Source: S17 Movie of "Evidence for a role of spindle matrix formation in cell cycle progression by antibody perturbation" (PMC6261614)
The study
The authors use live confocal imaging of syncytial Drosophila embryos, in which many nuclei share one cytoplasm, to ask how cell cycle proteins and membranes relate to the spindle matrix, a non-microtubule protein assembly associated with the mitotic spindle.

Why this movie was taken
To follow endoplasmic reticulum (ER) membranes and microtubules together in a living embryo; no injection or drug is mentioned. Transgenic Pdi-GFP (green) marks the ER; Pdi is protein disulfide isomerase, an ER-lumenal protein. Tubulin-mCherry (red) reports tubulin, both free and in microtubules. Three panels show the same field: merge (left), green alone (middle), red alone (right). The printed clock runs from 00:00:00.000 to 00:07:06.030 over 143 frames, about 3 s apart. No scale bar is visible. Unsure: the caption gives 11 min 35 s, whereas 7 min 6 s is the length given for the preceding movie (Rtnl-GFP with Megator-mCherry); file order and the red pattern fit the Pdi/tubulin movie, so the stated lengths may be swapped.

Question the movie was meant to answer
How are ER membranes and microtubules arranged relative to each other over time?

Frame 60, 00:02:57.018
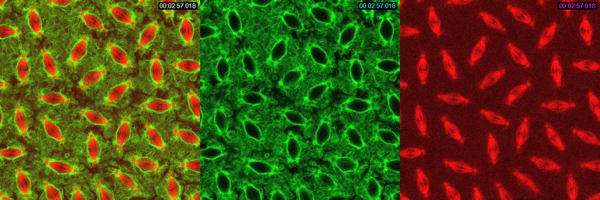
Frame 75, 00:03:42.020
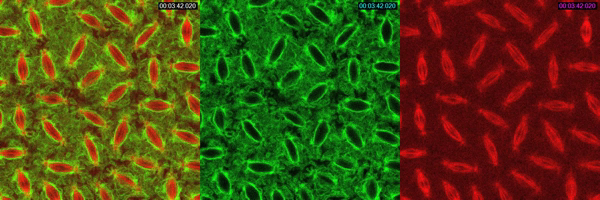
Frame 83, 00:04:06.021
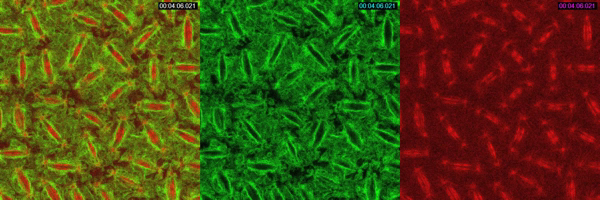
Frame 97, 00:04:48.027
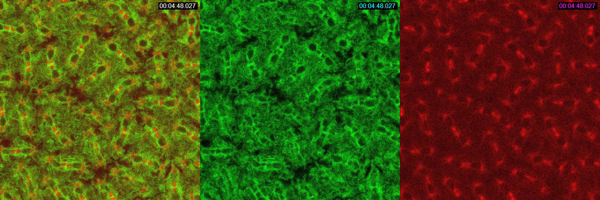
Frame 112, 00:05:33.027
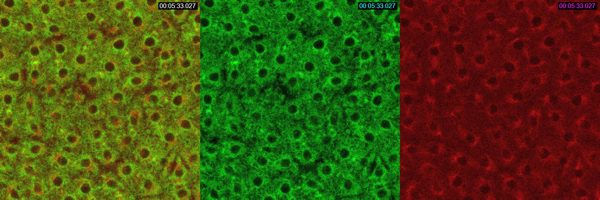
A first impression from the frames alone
An ER-poor zone persists through mitosis, and small, late daughter nuclei seem to cluster beside it. Frames: Pdi-poor, tubulin-containing patches at the centre and left-middle persist from metaphase through telophase (clear in frames 74-118) and leave a faint low-Pdi area near frame 130. Several of the smallest, least sharply bounded daughter nuclei at frames 122-143 lie in this area, while nuclei in the ER-rich upper field are large and round earlier. The notes explain slow nuclei by lag or depth and do not link them to local ER. Established: nuclear growth needs membrane supplied by the ER. Inference: local ER supply may limit envelope resealing or growth, or both may reflect a dip in the cortex.

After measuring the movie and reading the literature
Small nuclei do not follow ER-poor patches
Patches poor in endoplasmic reticulum do open between dividing nuclei in this fly embryo, but only 3 of the 12 smallest daughter nuclei lie beside the central one, no more than chance, and most small nuclei sit in a corner with ordinary ER, probably because one optical plane cuts them off-centre.

No z-stack is available, so the cause of the small nuclear sections is inferred. What can be tested is whether they follow local ER, and they do not.

In the syncytial fly embryo the ER tightens around each spindle in mitosis and spreads again afterwards. The first reader saw a Pdi-poor band persisting from metaphase to telophase, with small, late daughters beside it.

The patches exist. At telophase twelve sizeable areas fall below 0.7 of the median Pdi signal, the largest near the field centre. There Pdi falls to 0.47 of its median while tubulin stays at 0.90. But they are scattered, and the metaphase ER pattern predicts the telophase one poorly (0.13-0.20). I infer ordinary gaps between ER domains, consistent with the published Pdi-GFP cycle (PMC4331435).

The link to nuclear size fails in this embryo. Among 60 usable daughters, area is not detectably related to local Pdi at telophase (rho 0.06) or metaphase (0.18), and three of the twelve smallest lie beside the central band, as chance allows (p=0.25). The same area measure does find a visible pattern: eight of the twelve smallest lie in the lower-left quadrant, where Pdi is as high as elsewhere. S16, the one other testable movie, also shows no relation (41 nuclei, rho 0.04).

Why do those nuclei look small? At matched area, 10 of 12 exclude tubulin less well than other nuclei did, and their area runs a constant 26 px behind, which fits better than a delay. That is expected of off-centre cuts through equal spheres. Spindle sections nearby were already smaller at metaphase (rho 0.44). In S16 ER holes vary by 18% but Megator discs by only 7%, so one-plane ER holes exaggerate size differences.

Several measurements go against a simple depth account. Interphase sections nearby did not predict daughter area, and in a small paired subset mothers with larger sections had smaller daughters. S16 rim sharpness did not track hole area, and its smaller holes had slightly smaller discs. In the paired subset late envelope breakdown went with small size, though an independent estimate gave only a trend. Real lag or slower import therefore remains possible.

The source paper shows one metaphase frame in Fig 9B and does not discuss patches or nuclear size in the passages read. Only nuclei 56 and 59 fit the original idea well. The patches are real but ordinary; the proposed clustering is not there.

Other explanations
Mitotic lag or a genuinely slower restart of these nuclei. For: mother envelope-breakdown time against area, rho -0.72, p=0.0001 in a weakly paired subset (n=23). Against: an independent neighbourhood estimate gave only rho -0.23, p=0.07, and a pure delay fits worse than a constant deficit. About 22% as main cause.
Local ER limits resealing or growth. For: nuclei 56 and 59 are small at the edge of the central patch, and the upper confidence bound (0.36-0.41) leaves room for a weak effect. Against: rho 0.06 and 0.18, partial correlations 0.07-0.16, poorest-ER quartile 89 px against richest 93 px (p=0.41), and no relation in S16. About 3%.
A cortical dip causing both. Against: patches and small nuclei do not coincide beyond nos 52, 56 and 59. Untested without stacks. About 5%.
Bleaching or saturation as the source of the patches: mean green stays 101-108 in the frames sampled and tubulin stays present in the patch. Not supported.

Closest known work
Nearest: PMC4331435 (opened). Pdi-GFP with a histone marker in the same embryo stage; ER gathers round nuclei and spindles, spreads again in interphase, and is described as equally allocated to daughters. Same marker and cycle; gaps and nuclear size are not discussed in the passages read.
PMC9671068 (opened): ER envelope round the spindle; ER disruption shrinks spindles and reduces daughter separation. A perturbation, not natural local variation.
PMC5374399 (opened): 3D nuclear volume in fly embryos depends on DNA content and nuclear density; uses stacks, no ER.
PMC4359736 (opened): furrows divide the syncytium into units and regress in anaphase-telophase; membrane, not ER.
PMC9296133 and PMC6478680 (abstracts only): nuclear envelope growth or size depends on ER-derived membrane, in worm and fission yeast.
Left as new: nothing positive, only a null result for local ER against nuclear section area.

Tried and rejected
Mother-daughter pairing succeeded for only 32 of 61 (5 complete sister pairs), so per-mother values are weak. Anaphase onset gave rho 0.47 (n=22) with a first pairing and 0.08 (n=23) with a second, so it was discarded; the tracked metaphase ER-hole area was also uninformative. Distance to the nearest large patch: rho -0.13 with final area (p=0.3) and +0.29 with later growth (p=0.02, uncorrected, one of many tests), the one result leaning towards slower growth near patches; not relied on. In S16, areas under the ER threshold include nuclear holes, so its patches were not counted separately. Literature searches on perinuclear ER and embryo nuclear growth returned nothing closer.

